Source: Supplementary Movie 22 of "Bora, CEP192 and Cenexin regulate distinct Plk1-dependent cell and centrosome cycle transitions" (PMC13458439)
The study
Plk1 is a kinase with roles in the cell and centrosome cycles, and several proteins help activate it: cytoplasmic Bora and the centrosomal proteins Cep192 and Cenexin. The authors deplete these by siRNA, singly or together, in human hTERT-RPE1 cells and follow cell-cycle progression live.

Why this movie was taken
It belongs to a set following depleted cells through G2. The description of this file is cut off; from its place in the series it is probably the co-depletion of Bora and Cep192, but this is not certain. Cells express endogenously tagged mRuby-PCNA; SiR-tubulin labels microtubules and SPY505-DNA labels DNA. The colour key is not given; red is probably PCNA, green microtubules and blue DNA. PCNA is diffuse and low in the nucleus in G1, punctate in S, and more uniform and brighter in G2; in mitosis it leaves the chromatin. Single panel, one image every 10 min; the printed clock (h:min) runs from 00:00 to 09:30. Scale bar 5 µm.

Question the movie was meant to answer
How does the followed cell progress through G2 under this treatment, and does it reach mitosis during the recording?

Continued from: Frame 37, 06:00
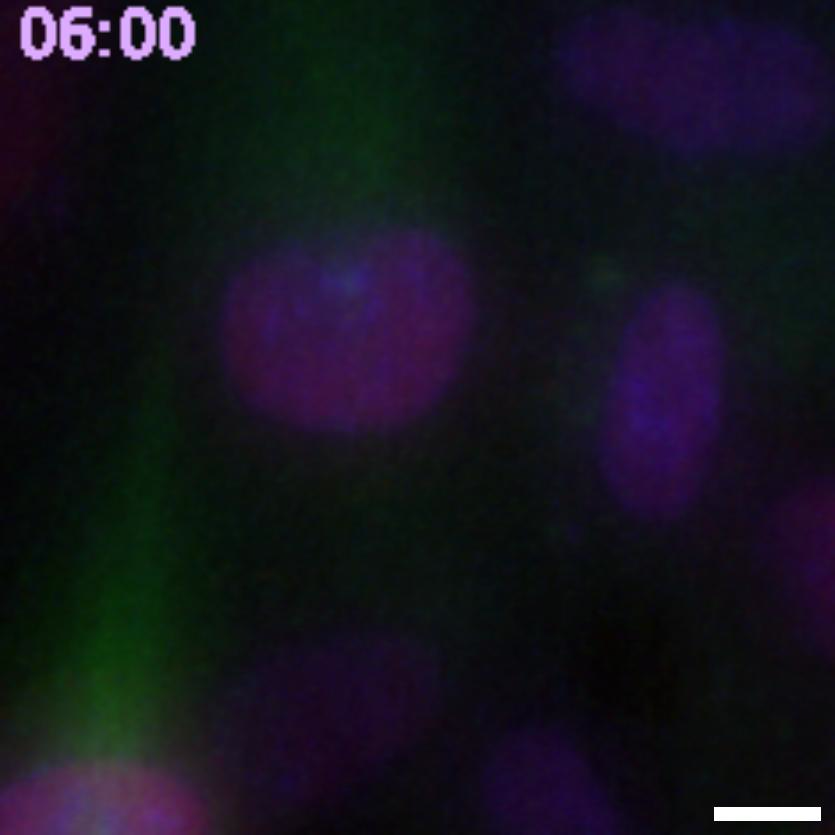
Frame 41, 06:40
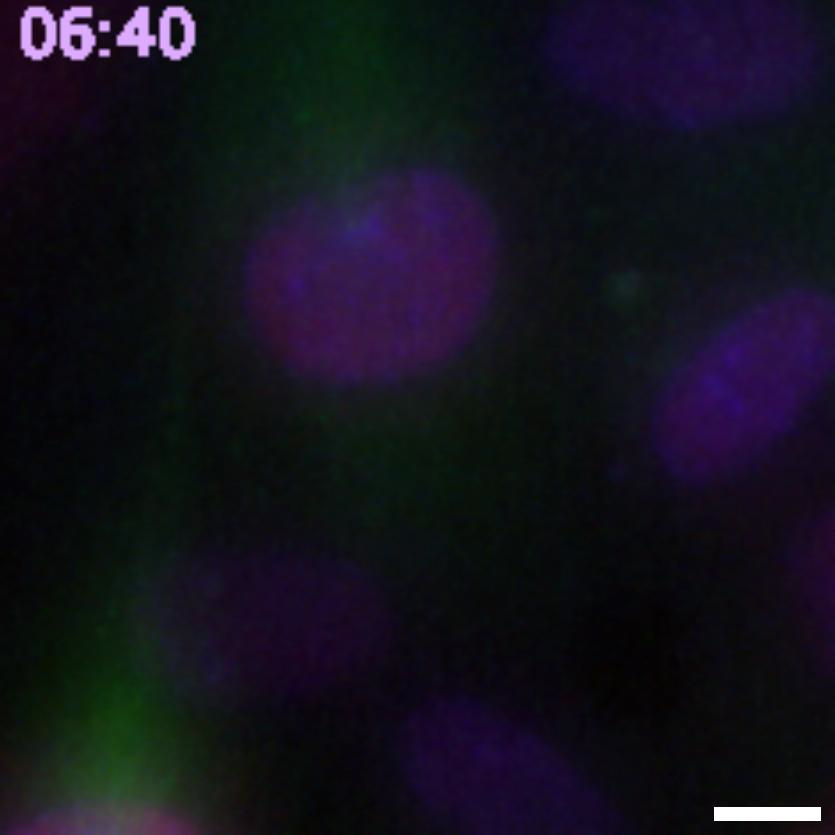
The followed cell is still in G2, about 5 h 20 min after its last replication focus disappeared, with no sign of mitotic entry. PCNA remains nuclear and even. A few small DNA-dense spots stand out besides the old patch, but without general condensation they could be ordinary heterochromatin coming into focus. Low Plk1 activity would explain this lengthening G2, but so would cell-to-cell variation or residual checkpoint signalling.

With the notch relaxed, the nucleus turns about 15° further by 06:10, then swings back about 30° by 06:30 as the notch sharpens again from 06:20 with the tubulin signal at its apex. The nucleus also moves about 2.5 µm further, partly through shared drift. This swing and recovery suggest a centrosome held at the envelope under fluctuating force. It still shows no separation or clear microtubule gain.

The elongated neighbour's nucleus turns by roughly 40°, mostly after 06:20, while its tubulin point barely moves and ends broadside to it. If that point is its centrosome, the nucleus is no longer following it, so my centrosome-forward reading no longer holds; the point could instead belong to another cell.

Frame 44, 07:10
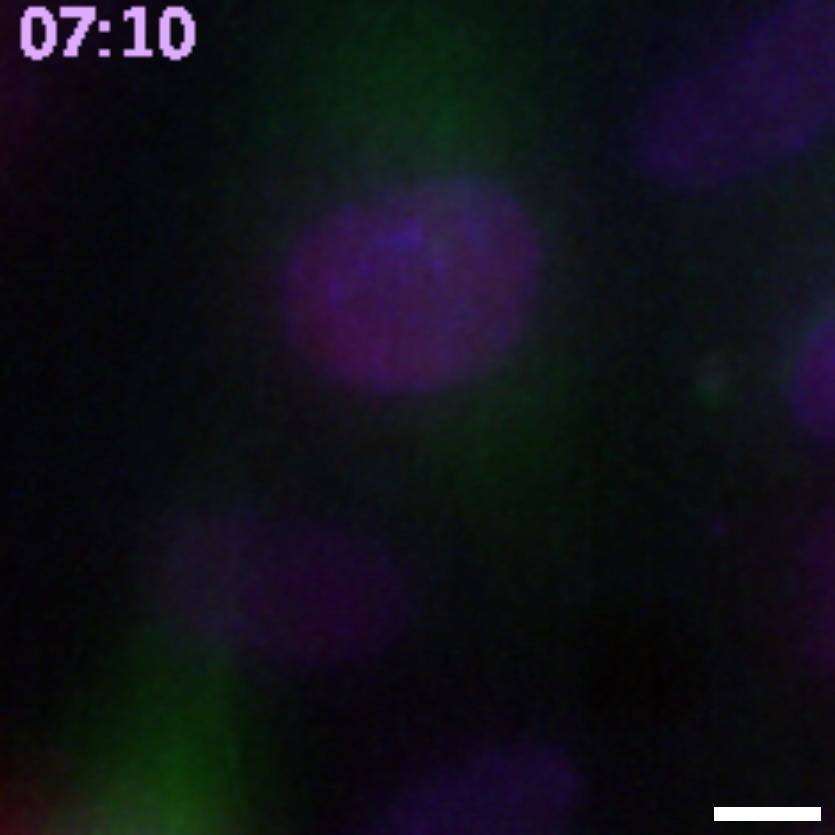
The followed cell is still in G2, about 5 h 50 min after its last replication focus disappeared. PCNA stays nuclear and even, and DNA shows only the old patch and a few small spots. Any Plk1-driven rise in cyclin B-Cdk1 is therefore still short of visible prophase.

The nuclear notch shallows by 06:50 and is gone by 07:10, leaving a smooth oval. The tubulin point overlaps the nucleus at 06:50, then becomes indistinct, so the centrosome probably slid over or under the envelope and stopped denting it. Relaxed cytoskeletal force would also fit. Smoothing without condensation is not mitotic rounding, and centrosome separation remains unreadable.

The elongated neighbour migrates out of the field, its separate tubulin point moving about 6 µm the same general way, behind the nucleus. A tiny DNA-positive speck, of unclear identity, also moves along. This shared travel makes the point that cell's likely centrosome again, weakening my doubt at 06:40, though it now trails rather than leads.

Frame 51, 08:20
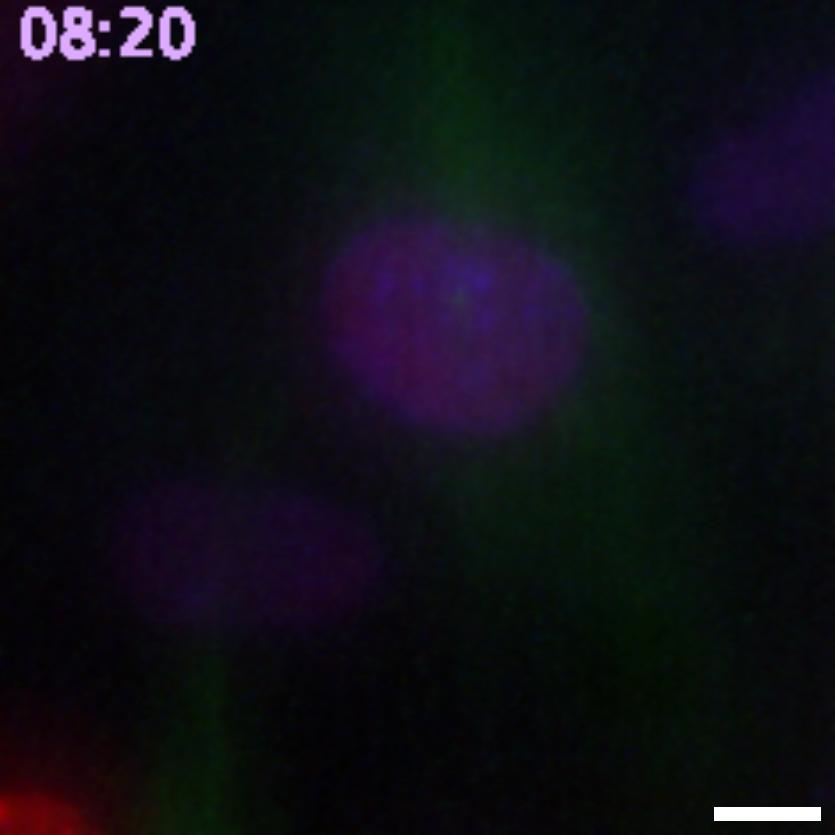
The followed cell is still in G2, about 7 h after its last replication focus disappeared, well beyond the roughly 4 h typical of RPE1. That is what a shortage of Plk1 activation would predict, though residual checkpoint signalling could also hold one cell this long. PCNA remains nuclear and even. The DNA-dense spots stay few and scattered and are no more contrasted than at 07:10, so there is no sign of prophase condensation.

The nucleus stays smooth, moves nearly 3 µm and turns gradually by about 35-40°, carrying its DNA-dense patch with it. From 07:20 a single tubulin point lies over the nucleus and keeps its place as the patch turns away, supporting a centrosome that slid over or under the envelope while the nucleus rotates beside it. Microtubule motors acting on the envelope probably drive this turn. A second focus is not resolved.

A very bright PCNA body with a curved edge enters at lower left from 07:20 and partly withdraws after 07:40. It is not the earlier G2-like cell, whose DNA signal was strong, because this one shows almost none. The lack of condensed DNA also argues against a mitotic cell, but too little is in view to identify its state.

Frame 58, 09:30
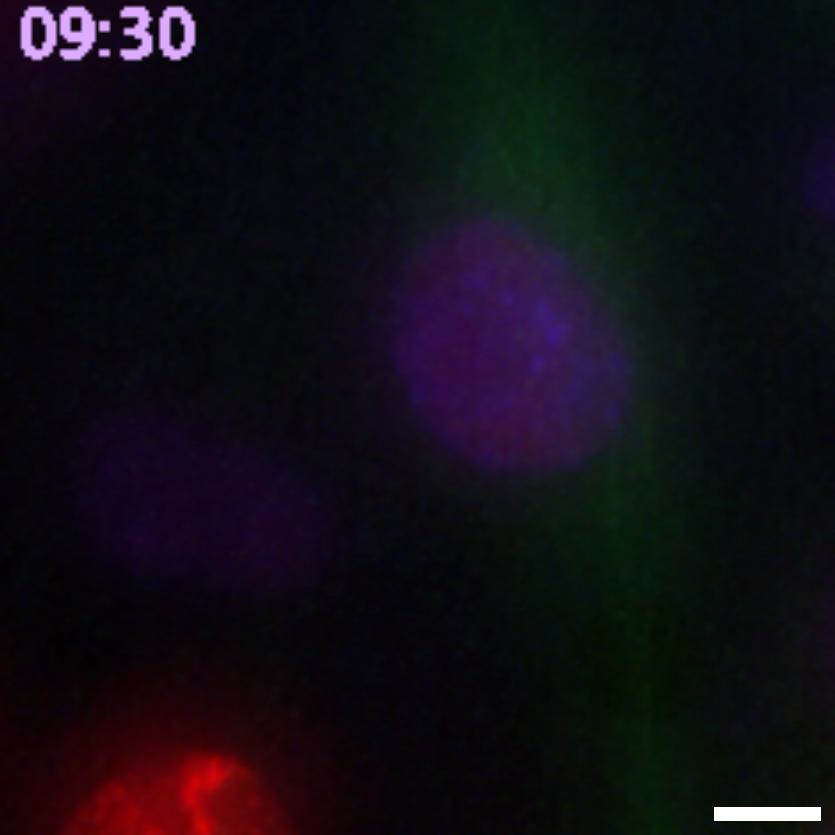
The followed cell ends the recording still in G2, about 8 h 10 min after its last replication focus disappeared, roughly twice the usual RPE1 G2. PCNA remains even inside an intact nucleus. The DNA-dense spots become slightly more prominent from about 08:30 but stay few and scattered, and the nucleus enlarges slightly instead of compacting, so the cell never reaches visible prophase. This fits too little Plk1 activity to trigger cyclin B-Cdk1, the expected result of losing its activators. One cell without a control in the field cannot exclude checkpoint arrest, nor show whether mitosis is blocked or only delayed.

The nucleus turns about 40° further, mostly by 09:00, carrying its DNA-dense patch and moving about 3 µm. The tubulin point over it is faint at 08:40-08:50 and lost afterwards, so centrosome separation stays unresolved. Microtubules still line the nucleus in an interphase array, with no spindle.

The very bright PCNA body moves further into view as a smooth-edged, nucleus-like shape with a curved internal band and small spots, but almost no DNA signal. This makes a mitotic cell less likely; an interphase cell with high PCNA and little DNA dye, perhaps in S phase, fits better, and a dying cell is not excluded.

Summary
In RPE1 cells leaving S phase, PCNA clamps unload from finished replication sites. Bora in the cytoplasm and Cep192 at centrosomes are known to help Aurora A activate Plk1, which then promotes cyclin B-Cdk1 activation and mitosis. This recording probably tests the loss of both. At 00:00 the followed cell was copying its last DNA, with PCNA in one large focus and a few small ones. The small foci vanished by about 00:40 and the last by 01:10-01:20, which dates G2 entry. PCNA then stayed even and nuclear until 09:30, about 8 h 10 min later. The chromatin kept only scattered dense spots, and no spindle formed. The nucleus was far from still: it turned by about 90° between 01:20 and 04:40, was dented beside a tubulin point and paused, apart from one brief swing, from then to about 07:10, smoothed, and turned through roughly 75° more by the end. The tubulin point stayed single and lay over or beside the nucleus until about 08:50. The markers show cell-cycle position but not Plk1 activity, and centrosome maturation could not be judged.

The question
The followed cell completes S phase, enters G2 and does not reach mitosis during the recording. For this single cell the movie answers clearly: foci are present at 00:00 and gone by 01:20, and the nucleus is intact with even PCNA at 02:00, 05:00, 06:40 and 09:30. G2 lasts at least 8 h 10 min. In the paper's control-siRNA movie, a cell imaged in the same three channels goes from its last foci to a spindle in about 4 h, so this G2 is about twice as long. A bright-PCNA neighbour also stays in interphase from 00:00 to about 06:40, if the nucleus that leaves and returns is one cell. The cause is answered only partly. Too little Plk1 activation would explain the result, but the depletion is inferred, few cells are seen, and checkpoint signalling could also hold a cell in G2. DNA-binding live dyes can themselves cause G2 arrest (shown for SiR-Hoechst [PMC5962532]), though the control cell divided on time. The recording ends too early to separate a block from a long delay.

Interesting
The nucleus rotates in one direction, nearly stops while a probable centrosome sits in a notch of its envelope, and resumes turning once the notch smooths. Dynein and kinesin-1 are known to pull and push between nucleus and centrosomes in G2 [PMC2850381], and the notch may act as an anchor (moderate confidence in the association, low in the mechanism). Centrin imaging in three dimensions with dynein or LINC-complex disruption would test this, and controls would show whether long G2 matters.

The followed cell's PCNA never rises in G2, but neither does the control cell's over its 4 h. Only in the later hours does it fall, ending 10-15% below its 02:00 level. Loss of mRuby-PCNA over many hours marks cell-cycle exit in RPE1 [PMC5464964], so early withdrawal from G2 is possible, but bleaching would give the same small change (low confidence). Cyclin B1 and p21 reporters would distinguish them.

A very bright PCNA body at lower left has a smooth nuclear outline, an internal band and spots, but almost no DNA signal. It is probably an interphase, perhaps S-phase, cell with high PCNA and little dye; a dying cell is an alternative (low confidence). A wider field, EdU and a death marker would distinguish them.

